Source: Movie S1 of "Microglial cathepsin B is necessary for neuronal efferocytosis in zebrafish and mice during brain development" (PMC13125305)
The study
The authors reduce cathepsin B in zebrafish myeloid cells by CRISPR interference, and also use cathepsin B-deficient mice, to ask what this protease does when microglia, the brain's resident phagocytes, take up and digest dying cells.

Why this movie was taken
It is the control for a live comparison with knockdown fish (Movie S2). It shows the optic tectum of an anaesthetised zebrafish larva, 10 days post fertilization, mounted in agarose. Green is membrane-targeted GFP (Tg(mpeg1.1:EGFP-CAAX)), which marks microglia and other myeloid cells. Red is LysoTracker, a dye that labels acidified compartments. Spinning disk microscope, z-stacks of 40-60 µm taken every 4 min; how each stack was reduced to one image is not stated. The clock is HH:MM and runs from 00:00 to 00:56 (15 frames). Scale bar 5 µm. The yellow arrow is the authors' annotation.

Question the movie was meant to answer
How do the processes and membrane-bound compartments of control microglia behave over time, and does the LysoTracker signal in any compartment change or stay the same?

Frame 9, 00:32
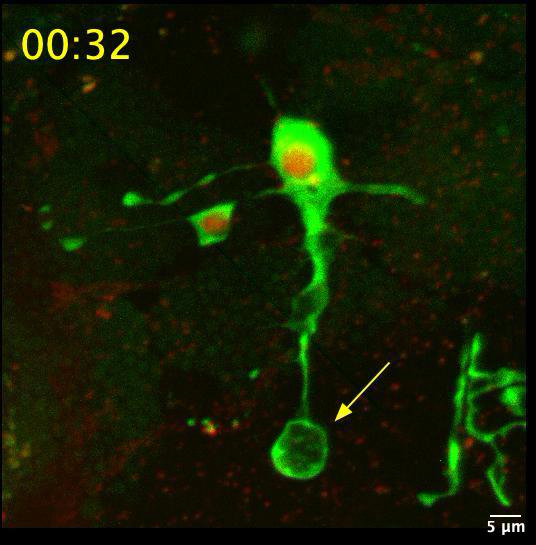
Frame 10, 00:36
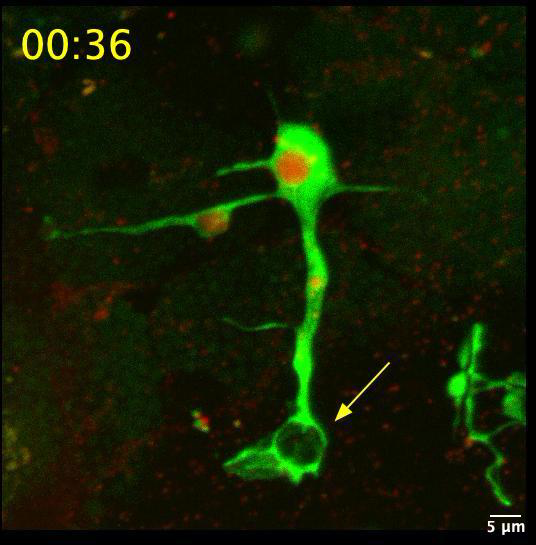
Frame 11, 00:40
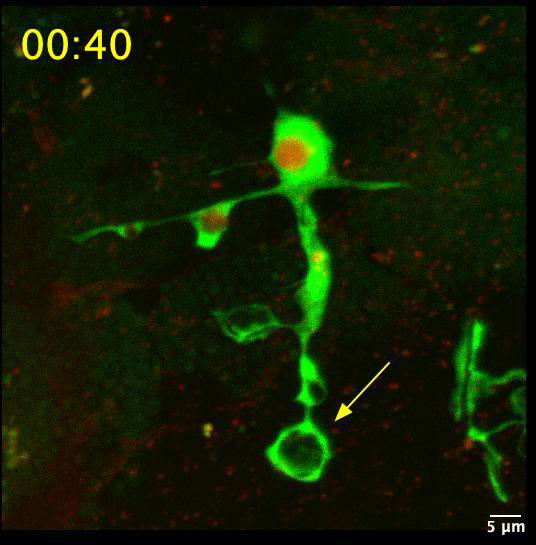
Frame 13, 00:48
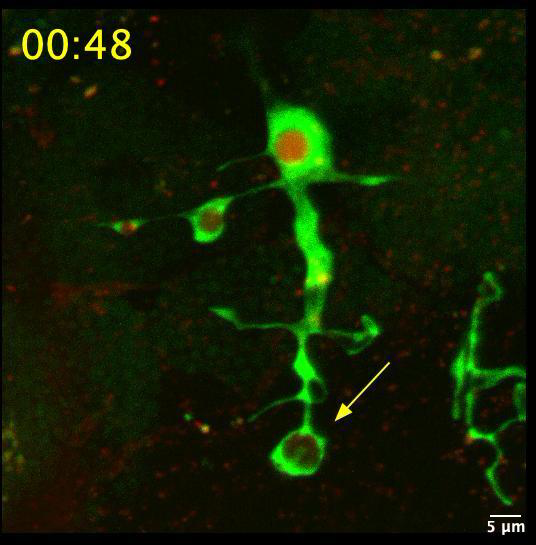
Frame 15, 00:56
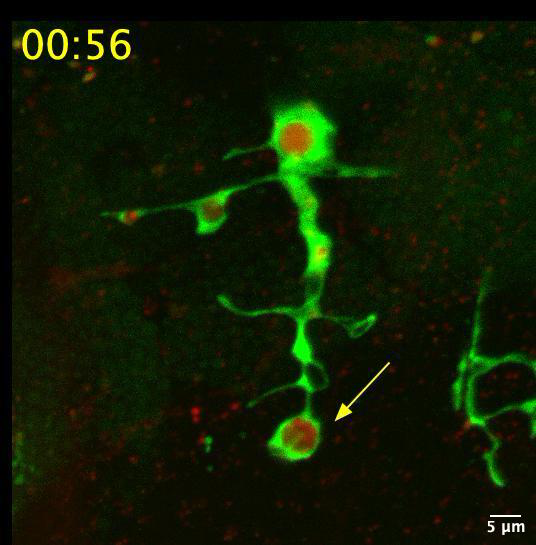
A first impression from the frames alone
A new phagosome acidifies at the process tip, without retrieval to the soma. Frames: the EGFP-CAAX-rimmed vesicle is LysoTracker-negative from 00:32 to 00:44, faintly positive at 00:48 and clearly positive by 00:56. It stays about 48 µm from the soma compartment throughout. Established: notes cite other zebrafish work in which tip phagosomes were carried to the soma before meeting Lamp1 lysosomes (PMC9674339). Inference: the acidifying machinery either enters the branch or is already there. A control cell that matures phagosomes remotely also means the knockdown comparison must score compartments in branches as well as in the soma.

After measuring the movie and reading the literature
A microglial engulfment vacuole acidifies far from cell body
In one control cell in a live zebrafish brain, a vacuole at the tip of a freshly extended microglial arm turned acidic about 48 micrometres from the cell body without first being drawn back, an event the source paper itself marks.

First the limits. This is one vesicle, in one cell, in one control movie. No cargo, lysosome or pump is labelled, and the one available test of lysosome delivery did not support it.

Microglia in the zebrafish tectum often catch dying cells at the end of a long arm. Whether the catch is acidified there or back in the cell body bears on how digestion is organised. Here a control cell extends a new process between 00:28 and 00:32, ending in a membrane-rimmed vacuole. Its lumen stays at background red for four frames, then reads 38, 72 and 103 at 00:48, 00:52 and 00:56, background 12-13. The red matches the lumen in size and moves with it, while red elsewhere fades. The vacuole stays 45-49 µm from the soma compartment. The observation is confirmed for 1 of 1 arrowed vesicles. Distances are projected, and the clip ends at 00:56, so retrieval may follow.

Does acidifying machinery enter the branch? Acidic puncta appear in the process from 00:36, 2-5 per frame against 0.09-0.18 expected by chance, and are rare in other processes. But they stay in the first 29 µm: one lies beyond at 00:36, none afterwards, and none at the vacuole rim before it reddens. Pumps brought by endosomes that the dye does not show explain the tip equally well. Acidification in place is seen; its cause is untested.

Movie S2's arrowed knockdown vesicle does not redden in the two frames where its lumen could be measured, but it is transient and the dye fades more.

The source paper reports the event: control cells extended processes whose compartments subsequently acidified, and acidified compartments in knockdown fish were mostly near the soma. Fig. 3d marks this vacuole as newly acidified. Fig. 1b already pictures acidic, cathepsin-B-active compartments along processes in another cell. Figs 3 and 5 and supplements S3 and S4 contain no distance plot. The Fig. 3d minute labels appear, by eye, not to match the movie clock: panels 0-12' look like 00:24 to 00:56.

The nearest other paper opened, PMC9674339, found at 3 dpf that tip phagosomes go to the soma and Lamp1 lysosomes do not enter branches, whereas Rab5 endosomes do. Age, branch length and marker all differ, so this cell is a lead, not a contradiction. What remains new is modest: measured distance and lag, and puncta entering the process, in one cell. Many phagosomes with Lamp1, Rab5 and a pH sensor at 10-20 s would decide it.

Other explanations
1) Proton pumps come by a route invisible to the dye (Rab5 endosomes or cup membrane), without visible lysosomes: about 0.45 as mechanism. For: Rab5 endosomes reach branch phagosomes in about 5 min and Lamp1 vesicles do not enter (PMC9674339); no red punctum seen reaching the tip. Against: nothing direct.
2) Cargo itself is or becomes dye-positive, or dye loads slowly after sealing: about 0.05. Uniform filling cannot separate this.
3) Acidic object above or below, in projection: about 0.04. Against: matches lumen size and position in three frames and moves with it.
4) GFP bleed-through or display scaling: about 0.01. Against: lumen green was already raised while red was nil; global red falls.
5) Retrieval follows after 00:56: likely, and compatible. The movie shows acidification before retrieval, not instead of it.

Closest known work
Nearest: PMC13125305 (source, opened): same cell and vesicle, described and marked; Fig. 1b also pictures acidic compartments in processes. Left as new: the distance and time measurements, no retrieval before acidification, and timed appearance of puncta in the process, in one cell.
PMC9674339 (opened by passages): 3 dpf tectum; tip phagosomes on branches averaging 20 µm are carried to the soma, Lamp1 vesicles stay out of branches and fuse on arrival (about 10 min), Rab5 endosomes enter (about 5 min); success was defined by transport into the soma. Differs in age, branch length (about 48 µm) and marker (acid dye, not Lamp1), so no direct contradiction.
PMC13250125 (opened by passages): human microglia in zebrafish, about 5 µm phagosomes retracted toward the body; no acidity-by-position result in those passages.
PMC4553390 (opened by passages): spinal cord phagosome-like structures on protrusions; no acidification result in those passages.
PMC9744438, PMC5719076, PMC10354229: search listing only. Peri & Nüsslein-Volhard 2008 and the original gastrosome paper were not read, so earlier reports may be missed.

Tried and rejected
Fading or gain as cause of the rise: rejected, other red falls. Overlying object: unlikely, lumen match and co-movement. Bleed-through: rejected. Puncta as chance overlap with background specks: rejected by density, and other processes of the field have 0-1 per frame.
Went against the fuller reading: no puncta beyond 29 µm in 5 of 6 frames from 00:36, none at the rim before reddening; the bright punctum does not advance (18.8, 17.4, 21.1, 21.6, 19.9, 19.2 µm). The left small compartment cannot be called a clean second event. The older left-branch compartment dims 199 to 56, more than the soma one, so acid signal at a remote site can also be lost; fading and saturation prevent a firm reading. The comparison before 00:32 has little power, because the process was only 0-360 px in area then, against over 2,000 px later.

